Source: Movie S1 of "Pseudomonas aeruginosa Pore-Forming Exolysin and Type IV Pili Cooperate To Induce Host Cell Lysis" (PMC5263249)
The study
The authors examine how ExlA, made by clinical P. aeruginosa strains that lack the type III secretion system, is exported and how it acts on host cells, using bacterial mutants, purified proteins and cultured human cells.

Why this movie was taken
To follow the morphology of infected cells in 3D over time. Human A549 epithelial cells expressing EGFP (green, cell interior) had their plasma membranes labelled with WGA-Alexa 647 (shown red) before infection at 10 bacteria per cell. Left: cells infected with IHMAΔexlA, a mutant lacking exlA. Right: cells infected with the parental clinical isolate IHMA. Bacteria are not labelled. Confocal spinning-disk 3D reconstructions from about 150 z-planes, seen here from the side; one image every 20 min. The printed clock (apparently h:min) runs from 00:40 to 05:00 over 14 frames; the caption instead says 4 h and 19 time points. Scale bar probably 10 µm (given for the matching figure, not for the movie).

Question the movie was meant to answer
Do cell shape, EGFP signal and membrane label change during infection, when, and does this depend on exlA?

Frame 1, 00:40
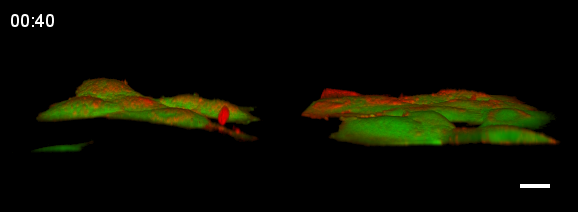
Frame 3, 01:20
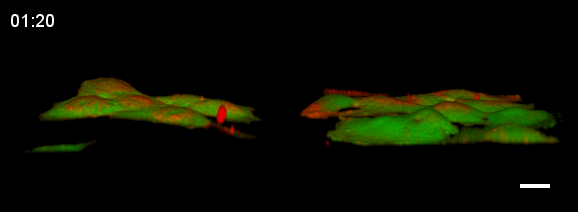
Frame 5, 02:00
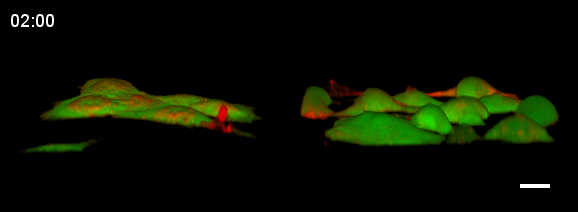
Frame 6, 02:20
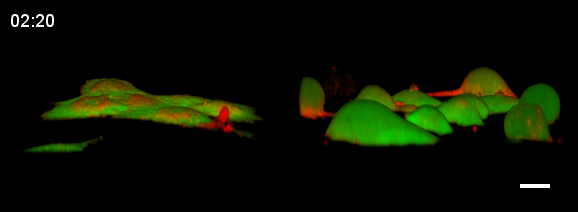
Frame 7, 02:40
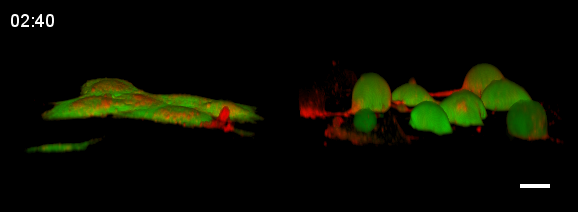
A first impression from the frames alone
A surface point is absent while the cell is nearly spherical and a point is present again after rupture. Seen: a WGA-rich point stands on this cell from 00:40 and persists through doming (02:00-02:40). At 03:00 the cell is a smooth near-sphere with no visible point. At 03:20, after EGFP loss, its remnant has a point near the top that remains until 05:00. Inference: swelling may pull membrane folds or a protrusion flat under tension, and pressure release may let a preserved cortical or membrane structure recoil. This would be a built-in indicator of pre-lytic tension, which the notes do not describe. It could also be a new crease in a slack shell, and the single smooth frame could reflect cell rotation or EGFP masking WGA.

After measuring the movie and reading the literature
Vanishing membrane knob may just be hidden
On one dying cell a small membrane knob is missing in a single picture, when the cell is roundest, and a point is there after the cell bursts; the knob could simply have been hidden behind the green cell, and the movie cannot show that it was pulled flat or that the two points are the same.

The decisive tests cannot be run: the cell's far side at 03:00 is not in this rendering, and no raw stack, tension probe or second movie exists. Everything below concerns one cell and one frame without a knob.

Human lung epithelial cells infected with the ExlA-producing strain dome up, lose EGFP and leave WGA-labelled shells. One rear cell carries a WGA-rich knob. The first reader saw it missing at 03:00, when the cell is roundest, and a point present at 03:20, and proposed that tension flattened it and lysis let it recoil.

The description is right. In 3 of 3 frames from 02:00 to 02:40 the knob stands 4.5-6.9 pixels above the fitted outline and is nearly twice as red as the face below it. At 03:00 nothing protrudes more than 0.54 pixel and the sky above is black. In 6 of 6 later frames there is a point.

The cause is untested. Hiding would suffice. In this 3D rendering (ImageJ 3D viewer) a green cell covers red structures behind it: 2 of 3 tested patches disappear under a dome and return, while the third stays dim after uncovering. These were covered by other cells, not their own. The knob is seen only above the crest, and a knob at its old, later or midway position would lie 98-100% inside the taller 03:00 outline. Against this, the knob had risen with the crest, so hiding requires a far-slope site or a tilt.

Whether the later point is the same knob is unknown. My first test looked strong, a match of 0.98 against at most 0.94 elsewhere, but a plain synthetic cap matches equally well, knob templates from earlier frames do not beat their nulls, and the knob matches itself poorly between 02:00 and 02:40. I withdraw it as evidence. The later point also lies 9 pixels to the left, and a second lobe stands near the old position, so a fresh peak in a shrinking shell is a real rival, at 25%; 1 of 2 other smooth domes became narrower at the top, though later.

Fig 4C shows the knob and the later pointed shell without comment and omits the 180-minute frame. Smooth swelling followed by contraction on lysis and unfolding of membrane on swelling are known. I put hiding at 55% and flattening with recoil at about 10%. It is most likely a display effect of low interest; the raw WGA stack at 03:00 would decide.

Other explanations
(a) New peak or crease in a slack, shrinking shell, original knob lost: ~25%, raised. For: remnant area is a third smaller than the frame-8 outline; the later point is not proven to be the old knob; frame 9 has a second lobe near the knob's old x (~414); 1 of 1 comparison shells that was clearly a smooth dome before lysis and narrowed later (left dome, apex width at 3 px: 20 px in frames 7 and 11, 5 px in frames 12-13). Mixed: the right dome stays broad (21 px in frame 7, 16-23 px in frames 9-14), so 1 of 2 smooth domes sharpened, and only late, whereas this point is there at once in frame 9. (b) Tension flattening then recoil (first reader's idea): ~12%. For: absence coincides with the roundest frame, and swelling does unfold membrane elsewhere. Against: no WGA-rich patch left on the visible face; no measure of tension; 1 frame. Its needed test, the far side at 03:00 plus tension or osmotic control, cannot be run. (c) Separate debris or another cell behind, or shedding: ~8%. Against: knob rises with the crest in frames 5-7. (d) Knob moved to the visible right edge: the redder right edge in frame 8 (0.65 at y 85) speaks for it, but edges of other green domes reach 0.75, so it is not distinctive; included in the 55% as a tilt or turn.

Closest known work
Nearest opened: PMC6294780 (passages): pyroptotic macrophages look smooth before rupture, swell by up to 50% and contract after lysis. Same: smooth, then lysis, then shrinkage. Differs: other trigger and cell, and no single protrusion followed. PMC3909012 (opened, passages): hypotonic swelling unfolds folds and microvilli with whole-cell capacitance unchanged; the reader's general mechanism is therefore known, but without lysis or one trackable knob. PMC10657445 (opened, passages): swelling triggers NINJ1 oligomerization and membrane permeabilization, and PEG osmoprotection delays it in ferroptosis; no surface landmark. PMC4111512 (opened, passages): ExoU causes rounding, cytoskeletal collapse and late blebbing; protrusions gained, not lost. PMC9260685 (opened, passages): ExlA rounding through calcium influx; no knob found. PMC5437091 (opened, searched for swelling and microvilli terms): no match. PMC5263249 is the source. Left as new, if real: one micrometre-scale knob lost and regained around lysis; that is not shown here.

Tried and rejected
Template matching as proof of identity: withdrawn, because a synthetic cap matches frame 9 equally well (0.98), frames 5 and 6 templates do not beat their nulls, and frame 5 to frame 7, the same knob, gives only 0.74-0.85. Splicing or repeated frames: rejected, all frame differences non-zero. Stage drift: a red dot moves ~2 px in x and 1 px in y between frames 7 and 9, against 9 px for the point. Noise: knob height is about 10-15 times the fit residual. Red saturation: right-side maximum 247 or less. Knob on the frame-8 skyline: none, sky is 0. Red right edge in frame 8 as the knob: not distinctive (0.65, other edges to 0.75). Apex width as a general before/after test: 1 of 2 smooth domes sharpened, too few and affected by overlap.

